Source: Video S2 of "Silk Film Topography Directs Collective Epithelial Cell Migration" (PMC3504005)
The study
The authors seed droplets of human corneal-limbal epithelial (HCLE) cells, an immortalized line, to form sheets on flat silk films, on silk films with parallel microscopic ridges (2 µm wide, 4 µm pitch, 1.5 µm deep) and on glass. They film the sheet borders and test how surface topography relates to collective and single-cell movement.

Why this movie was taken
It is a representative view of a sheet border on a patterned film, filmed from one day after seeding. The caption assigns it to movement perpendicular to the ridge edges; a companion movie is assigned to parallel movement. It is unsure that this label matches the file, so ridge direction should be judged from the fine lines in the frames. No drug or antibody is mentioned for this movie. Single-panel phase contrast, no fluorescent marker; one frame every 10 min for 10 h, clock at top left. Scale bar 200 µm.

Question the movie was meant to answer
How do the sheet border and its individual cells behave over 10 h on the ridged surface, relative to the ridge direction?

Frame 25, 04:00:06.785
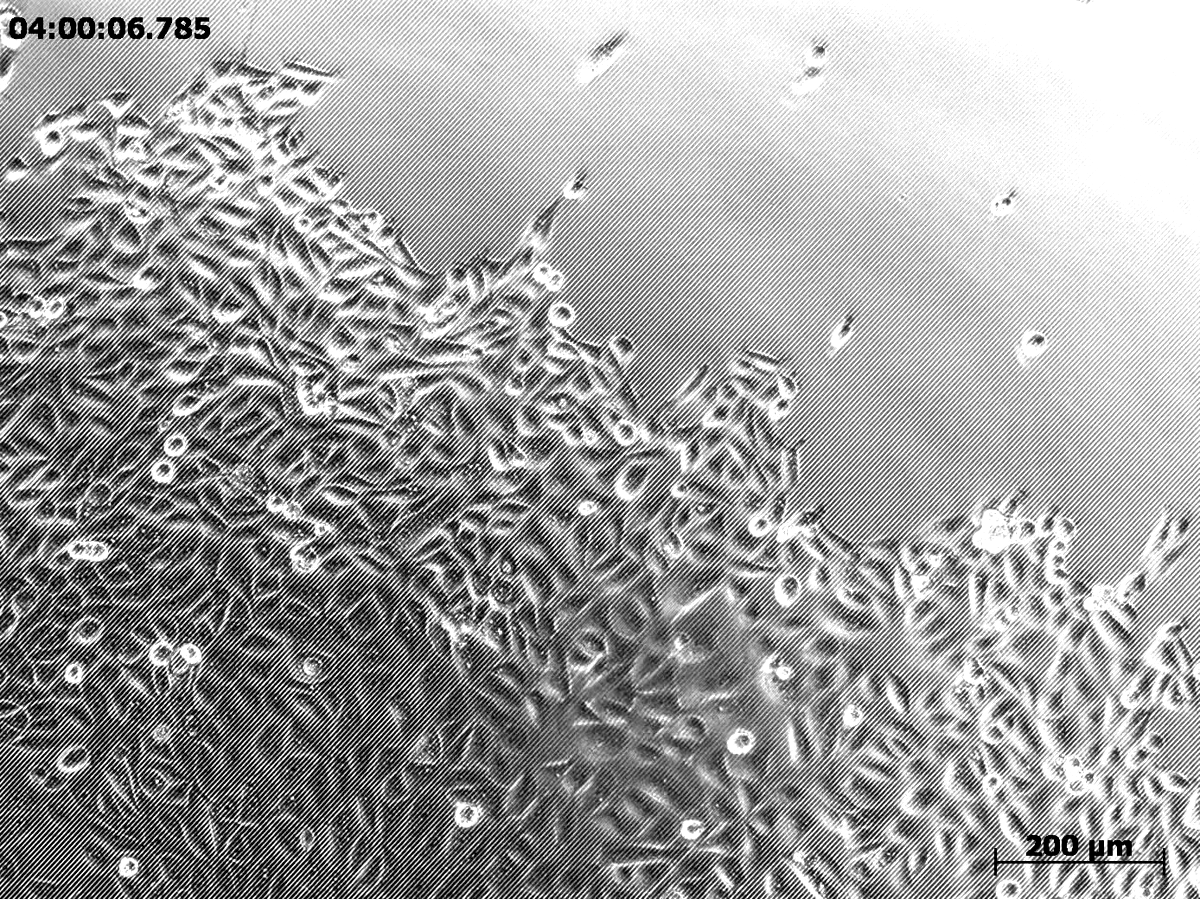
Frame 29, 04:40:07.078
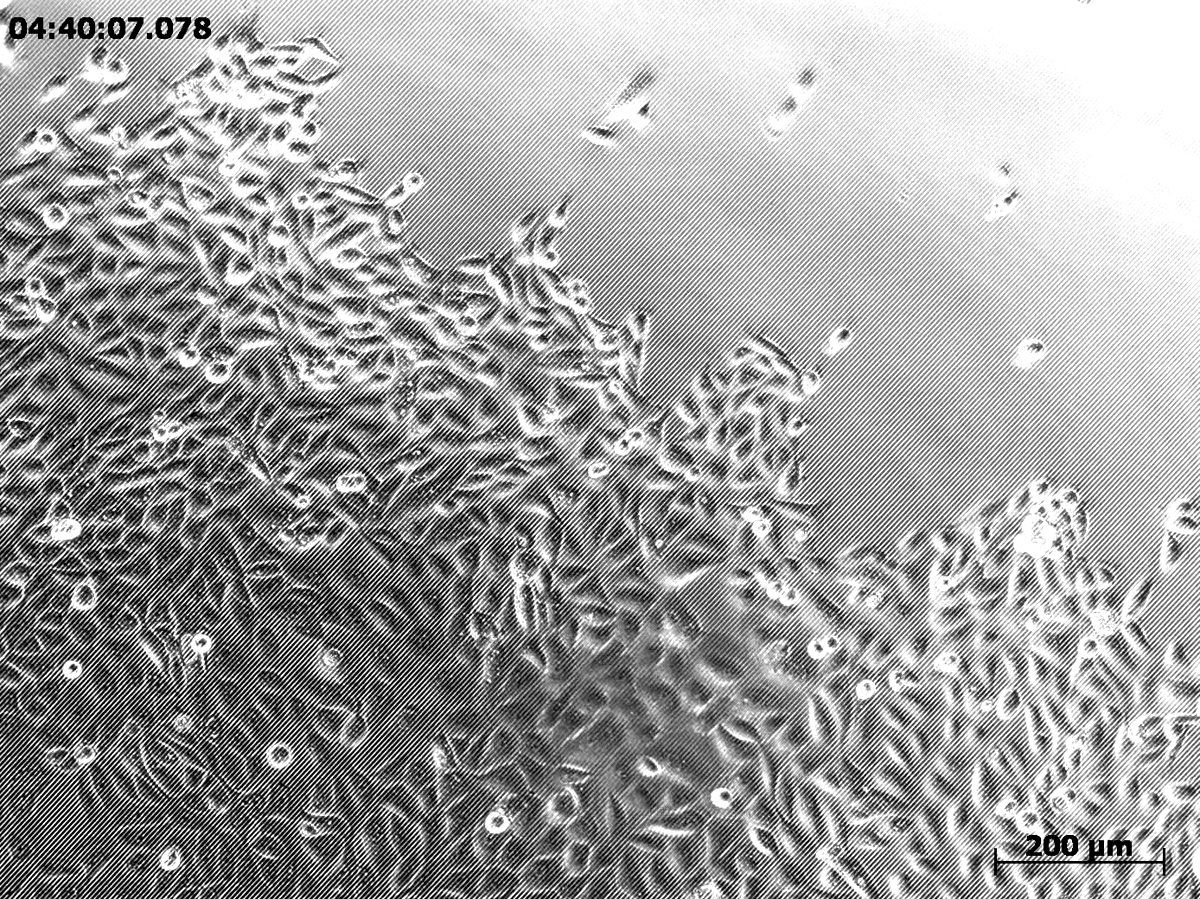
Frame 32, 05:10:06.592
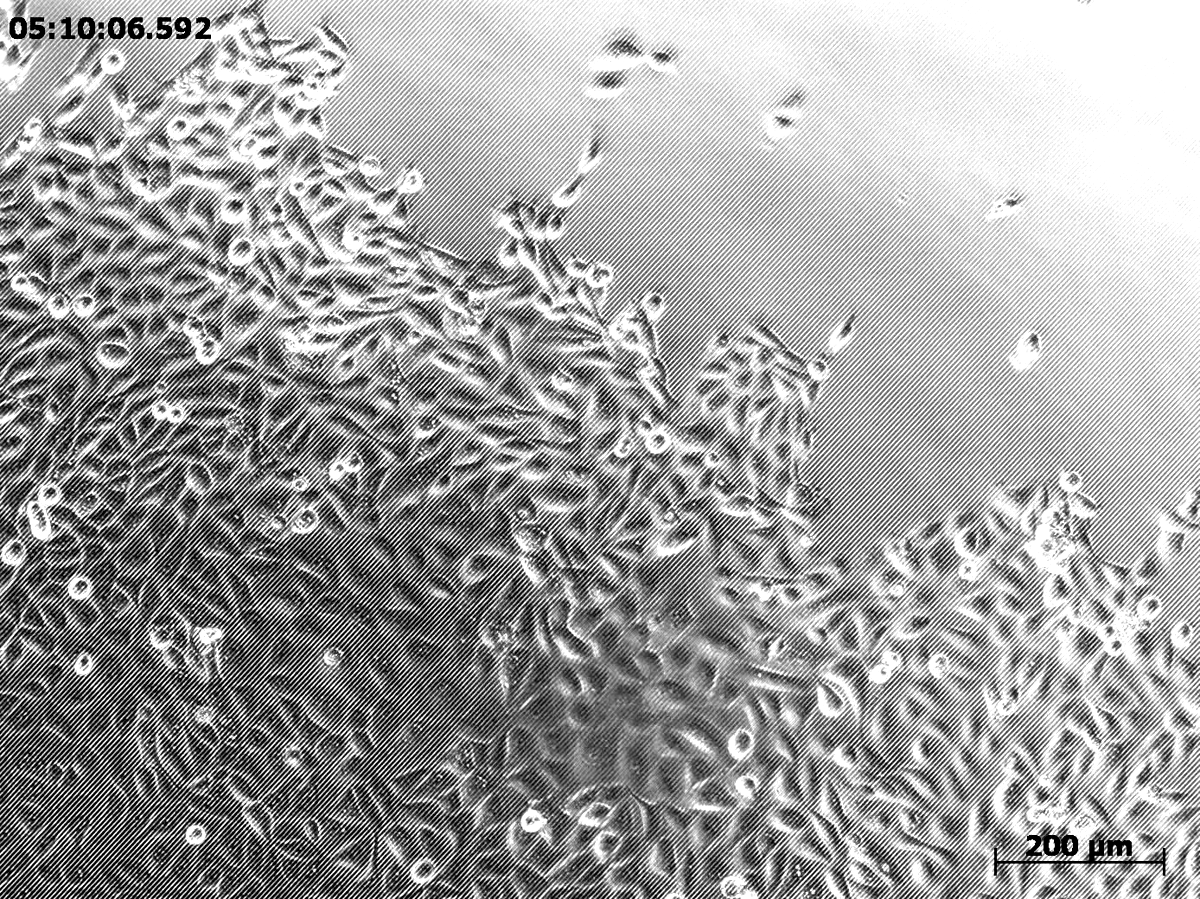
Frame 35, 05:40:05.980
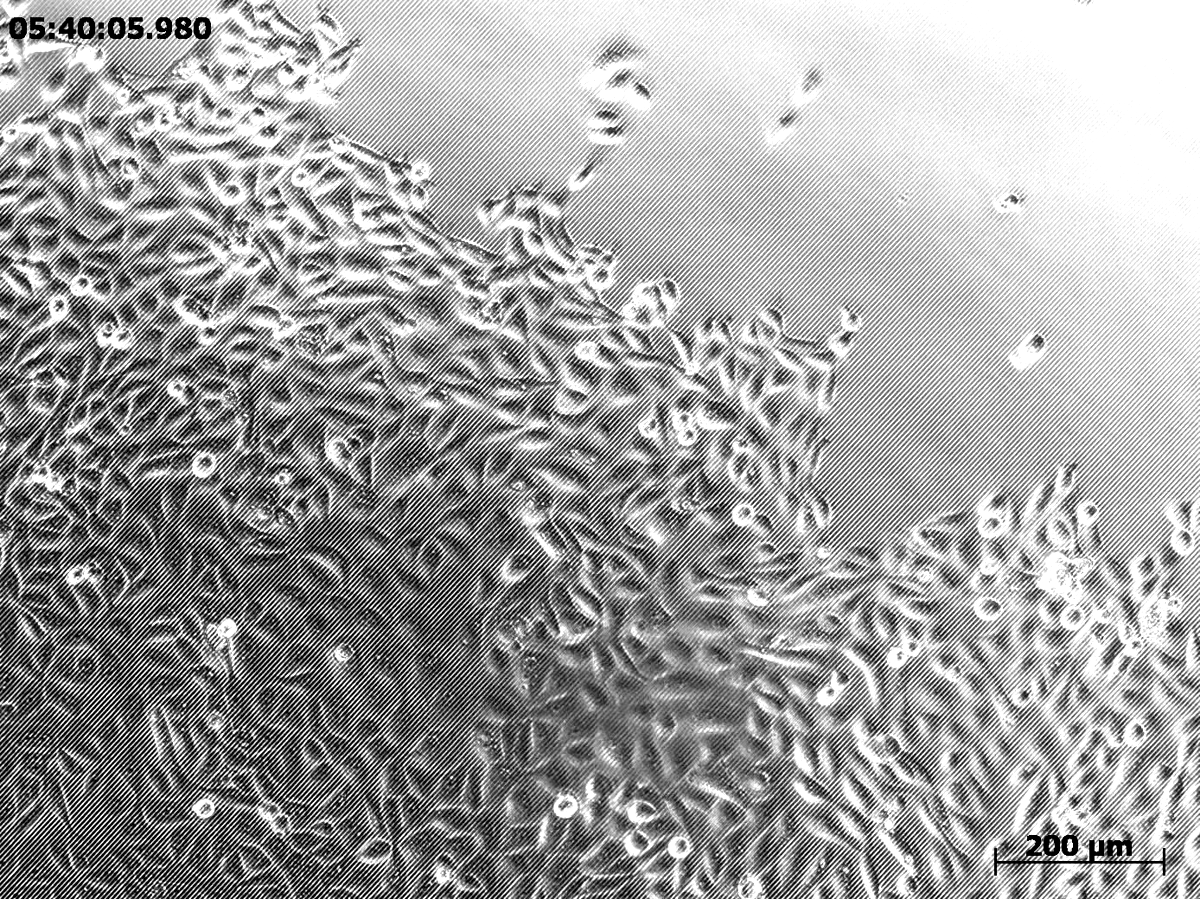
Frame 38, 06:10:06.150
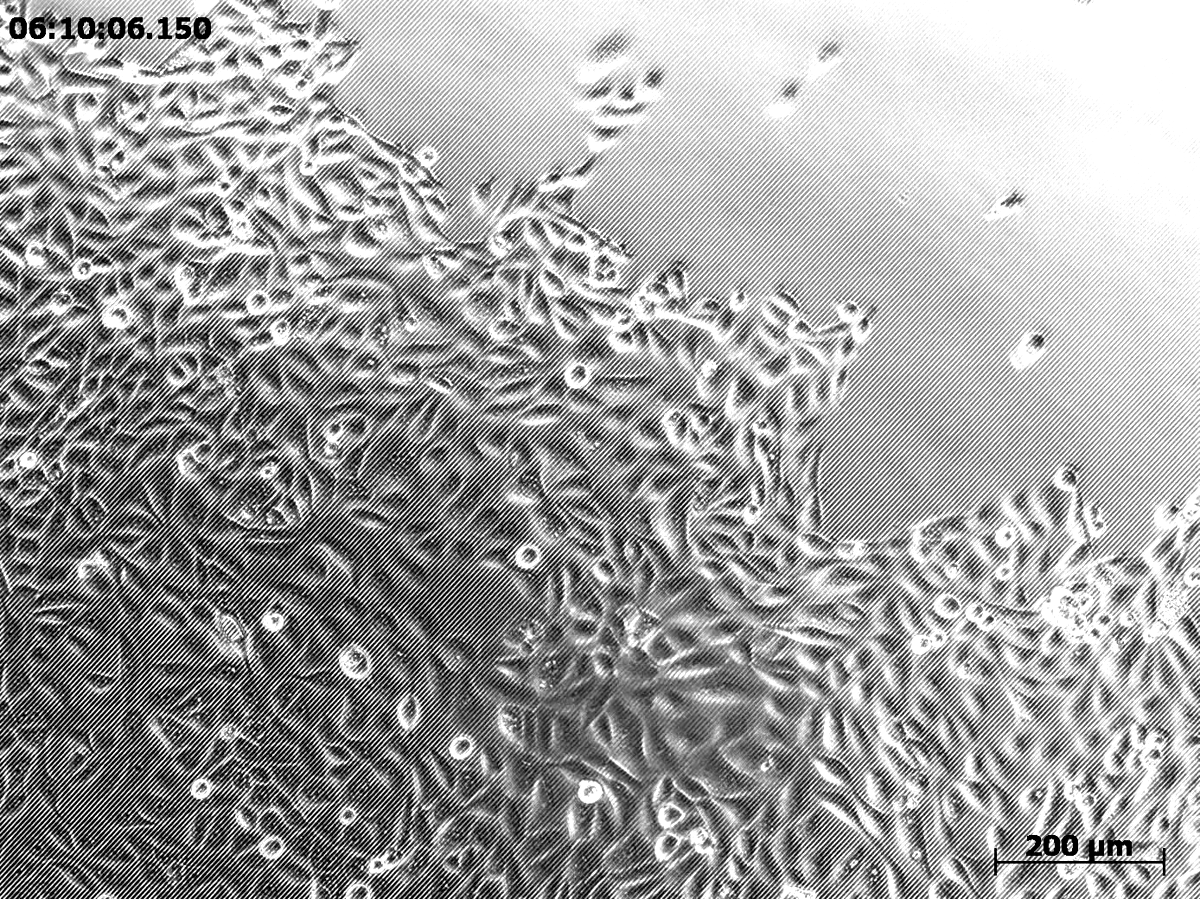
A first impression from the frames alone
Escaping cells and column head for pre-existing isolated cells. Seen in frames: an elongated isolated cell lies ahead of the middle cluster from the start. The first shed leader (04:10), the second (04:30), the later chain and the rebuilt column all end up beside it, and the border then reaches back to this group. The cluster beyond also reaches the isolated cell that lay ahead of it by 05:20-05:40. The notes found several of these paths steeper than the ridges, so the ridges alone do not explain the heading. Inference: isolated cells could attract border cells through secreted cues, matrix trails or film deformation. Chance meeting of outward-moving cells is the simple alternative.

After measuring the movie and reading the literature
Border cells meet lone cells; attraction not shown
Three cells leaving one point of a spreading corneal cell sheet each travelled to the same lone cell ahead of it, but the direction in which the sheet was already spreading predicts their paths about as well as attraction does.

The decisive test, comparing many borders with lone cells in randomised places, cannot be run here: the movie holds one column of leaders heading for one cell. The heading test that could be run did not favour attraction.

The movie shows a corneal epithelial sheet spreading on ridged silk with a few cells already ahead of it. The first reader saw leaders from the middle cluster end beside one of these and asked whether lone cells attract border cells.

The meetings are real. Lone cell A stays in one small area for hours. Three of three tracked leaders from one column end beside it: one leaves at 04:10, the next at 04:30, and a chain follows. The column later joins the sheet, loosens at its base and is bridged again. Of five objects ahead of the border at the start, A and C are clearly met and D is met or nearly met; B and E are not reached by the sheet. Drift is too small to matter.

The ridges run at about 47°, the border faces about 59°, and the leaders' net headings are 63-65°. Ridges alone explain the paths poorly, as the reader said, although without the arrival steps they do no worse than A's bearing. The mean border normal has the lowest error in all four subsets of steps; A's bearing beats it in 6 of 15 steps, and the difference lies within reading error. In favour of attraction, headings steepen towards A in all three leaders, and only 2.8% of shifted positions of A fit as well. That test is biased, because the tracks were picked for ending at A. Before contact the border had not advanced consistently further in lanes holding lone cells.

On flat silk a chain and a column form with no lone cell ahead in the view, although a column later reaches cells the sheet had shed. In Video S3 a protrusion grows near a lone pair without touching it.

One detail is worth keeping: cell D lay along the ridges for about seven hours, then turned nearly upright as the border closed in. It is one of four tracked objects, and B did not turn.

The paper reports leader activity ahead of parallel-moving sheets and draws detached leaders, but I found nothing on meetings with lone cells. Footprint guidance and substrate-borne attraction are known elsewhere. The ridge direction and Fig 5D's match to Video S3 indicate that the S2 and S3 captions are swapped.

My judgement is that outward-moving leaders, probably following one another, met cells in their way. That cause is inferred; attraction is neither shown nor excluded.

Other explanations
1. Short-range attraction or sensing, within about 100 µm: about 15%.
For: headings steepen in 3 of 3 leaders. 1 of 4 tracked isolated objects, D, turned clearly: axis 45-55° until about frame 41, 60° at frame 45, 83-91° at frames 51-55, while the masked gap to the border (bearing about -77°) fell from 61 to 49 to 3 px.
Against: in L2 the bearing to A falls (63, 63, 47°) while the heading rises (49, 67, 75°). Object B stayed at 43-58° at gaps of 37-107 px, though it is a pair and the neighbour is the group around A. A and C show no clear turn; C's bearing lies close to the ridge axis, so C says little. D's mask is nearly round early on (aspect ratio 1.3-1.5), and masks widen outlines.
2. Matrix trails left by A or the first leader: about 10%, overlapping with following. A stayed in a small area; later leaders reuse L1's lane. Untested.
3. Ridge guidance alone: unlikely, about 5%. Largest mean error in 3 of 4 subsets, but 12.1° against 13.0° for A's bearing once arrival steps are left out, and 3 of 15 steps fit it best.
4. Stage drift or video artefact: rejected. At most 2 px in these frames, against steps of up to 45 px.

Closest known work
Nearest, opened: PMC3504005 (source). Same cells and film, leaders ahead of parallel-moving sheets. Left as new: several leaders of one column meeting one pre-existing lone cell, and one lone cell turning off the ridge axis as the border nears. Both are single cases.
PMC8257581 (opened in passages): MDCK and Caco2 cells leave long-lived footprints that draw later movement to visited ground. A possible basis for lane reuse, but isolated cells on micropatterns, no border.
PMC8077938 (opened in passages): model of attraction between two cells through substrate deformation, motivated by endothelial cells on soft gels. No sheet, no ridges.
PMC6478854 (abstract only): contracting fibroblasts attract macrophages from several hundred µm through collagen. Other cells, fibrous gel.
PMC6110746 (abstract only): followers' mechanics choose leaders at epithelial margins, which could explain repeated leaders from one site without a target.

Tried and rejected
Extra border advance in lanes holding isolated objects: none consistent in 5. A's bearing as a better predictor than the border normal: not found in any of four step subsets, and not separable with 6-px reading error. Net movement of A to the border: none. General reorientation of isolated cells near the border: 1 of 4. Drift: rejected. A first isolated-cell tracker gave no output and was rerun. Not done: automatic blind tracking of all leaders, counts of all detachments, heading measurements in S1 and S3.

